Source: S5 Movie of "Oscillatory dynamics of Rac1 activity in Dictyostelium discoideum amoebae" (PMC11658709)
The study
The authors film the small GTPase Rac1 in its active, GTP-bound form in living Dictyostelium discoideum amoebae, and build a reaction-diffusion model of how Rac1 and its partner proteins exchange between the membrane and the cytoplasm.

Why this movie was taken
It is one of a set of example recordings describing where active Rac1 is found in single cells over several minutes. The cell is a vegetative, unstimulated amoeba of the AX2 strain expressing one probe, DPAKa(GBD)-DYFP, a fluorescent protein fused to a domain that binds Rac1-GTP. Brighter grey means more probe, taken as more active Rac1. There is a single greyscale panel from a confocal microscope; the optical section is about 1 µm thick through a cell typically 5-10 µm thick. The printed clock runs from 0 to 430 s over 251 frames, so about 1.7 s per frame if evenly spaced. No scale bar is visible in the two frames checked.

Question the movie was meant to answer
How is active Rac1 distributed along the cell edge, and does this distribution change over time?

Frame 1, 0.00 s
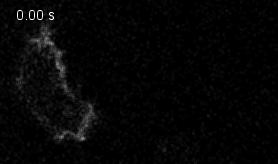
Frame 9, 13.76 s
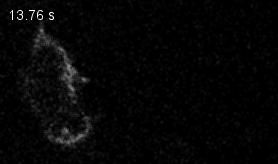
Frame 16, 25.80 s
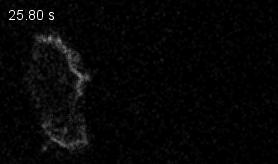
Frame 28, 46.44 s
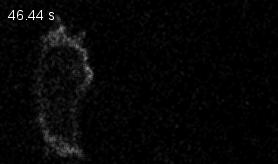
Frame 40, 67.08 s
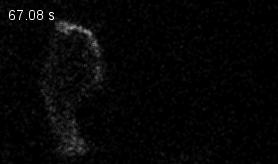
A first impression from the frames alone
The cell crawls broadside: its long axis lies across the direction of travel, with Rac1-GTP mostly along the leading long flank. Seen: from 0 to about 158 s the cell stays elongated, yet its centre shifts by nearly one cell width toward the long flank with more probe, roughly perpendicular to its long axis. A similar posture returns at about 377-416 s. Established: Dictyostelium usually elongates along its path behind pseudopods, while sideways, keratocyte-like fan movement is described mainly in mutants or after signalling changes. Inference: a Rac1-active band along a whole flank may let an ordinary vegetative cell move in a transient fan-like mode. The notes report the lasting side but not the unusual relation between shape and direction.

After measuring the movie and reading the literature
An amoeba's long side led for 158 seconds
In one of six filmed cells, an unstimulated amoeba more than twice as long as wide moved almost exactly sideways for about two and a half minutes, with active Rac1 stronger on the advancing long side than on the trailing one, but its front was uneven and nothing shows that Rac1 caused the sideways travel.

Two tests needed for the causal claim came out against it, and the decisive ones (volume imaging, many cells, Rac1 perturbation) cannot be run here. The width of the Rac1-rich domain does not predict whether the cell moves side-on: rho 0.07-0.23 in this cell, no significant relation in S9. The domain is as wide just after the broadside phase as during it.

What remains is a movement seen in 1 of 6 cells. Dictyostelium cells usually stretch along their path. Here, for the first 158 s, the cell is 2.3 times longer than wide and its centre moves 52 px across that axis against 5 px along it, an angle of 85 degrees. Each third agrees (90, 81, 76 degrees), as do longer lags, though short lags are noisy. The same code finds 3 degrees when this cell later streamlines and 1 degree in a streamlined phase of S9. Both contours advance, so the cell truly translocates. The suggested repeat in frames 220-243 recovers the posture but not the motion (49 degrees).

The Rac1 claim needs trimming too. The leading flank is 1.53 times brighter than the trailing one, in 95% of frames, but the tips are equally bright, the leading half holds only 56% of rim signal, and the longest unbroken bright stretch is a quarter of the perimeter.

Is this a fan? The front is lobed; early on the upper flank advanced 24-38 px while parts of the lower retreated up to 22 px, and the cell is slower than in its next phase. I favour ordinary amoeboid motion with several protrusions along one broad front. That they compete or pull is inferred; strict alternation was not significant (p about 0.7). A transient fan-like mode is not excluded, and one thin section hides the 3D shape.

None of five other movies shows clear broadside travel. S9 spreads sideways with Rac1 in front and DGAP1 behind, but travels obliquely at 50 degrees. S6 is as elongated with Rac1 at its poles.

The paper reports the frontal Rac1 domain and direction of migration. Fig 1C seems to start near 165 s, after this phase, and Fig 6C plots angle and time only. Fans in starved wild-type AX2 are known, as are mode switching in an NF1 mutant and perpendicular re-extension in vegetative cells. What is new is one Rac1 recording of a side-on episode in a vegetative cell.

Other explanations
(1) True transient fan/keratocyte-like mode (first reader). For: long axis across path, Rac1-rich front, whole-body translocation; front-half incoherence is not statistically established over the whole phase, and frames 33-63 do advance at all heights. Against: lobed, indented front, opposite motion of the two halves in frames 1-33, no stable kidney outline, slower (median 26 vs 37 px/min in the next phase), and longest bright run only 25% of the perimeter, versus 18-19% in frames 94-145. About 0.2.
(2) Stretched dipole with incidental sideways drift. For: bright tips; S6 is such a cell. Against: leading flank as bright as tips, 52 px across vs 5 px along. About 0.12.
(3) Section artefact: true long axis out of plane. Only about 1 um of 5-10 um is imaged; needs volume imaging. Both contours moving together argues against. About 0.06.
(4) Segmentation or stage drift: controls give 1-3 deg; drift would have to mimic net motion toward the Rac1-rich side. About 0.02.

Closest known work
Nearest: PMC6799977 (opened): wild-type AX2 shows amoeboid, keratocyte-like and oscillatory modes; 20-50% are fan-like after 6 h low-density starvation, most vegetative cells are amoeboid. Same: axenic wild type, broad front. Differs: starved, stable fans, actin marker, no Rac1.
PMC9563996 (opened): fan motility defined as a stable kidney shape elongated perpendicular to motion; reversible switching in one cell. Differs: NF1-deficient DdB, developed cells, actin.
PMC2581918 (opened): wild-type vegetative cells elongate, rotate or oscillate, the last by re-extending pseudopodia perpendicular to the long axis; shape-motion coupling is weak in vegetative cells. Differs: population statistics, no Rac1; no sustained broadside episode in what I read.
Abstract only: PMC8666840, PMC8727941 (fan modes), PMC6926487 (active Rac at the front).
Left as new: one Rac1-GTP recording of a vegetative AX2 cell travelling side-on for 158 s.

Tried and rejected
Tests that came out against: (a) wider Rac1 domain gives broadside travel - no significant relation in either cell, and width is as large in frames 94-120 (0.49 of perimeter) and 220-243 (0.49) as in the broadside phase (0.42); (b) strict alternation of the two front halves - r = -0.37 but p about 0.7; (c) repeat in frames 220-243 - 49 deg. Not possible here: volume imaging, many-cell axis/velocity statistics, actin, adhesion or force, perturbing Rac1. Rejected analyses: early masks with holes; S6 numbers in a check (broken masks); very short-lag angles.

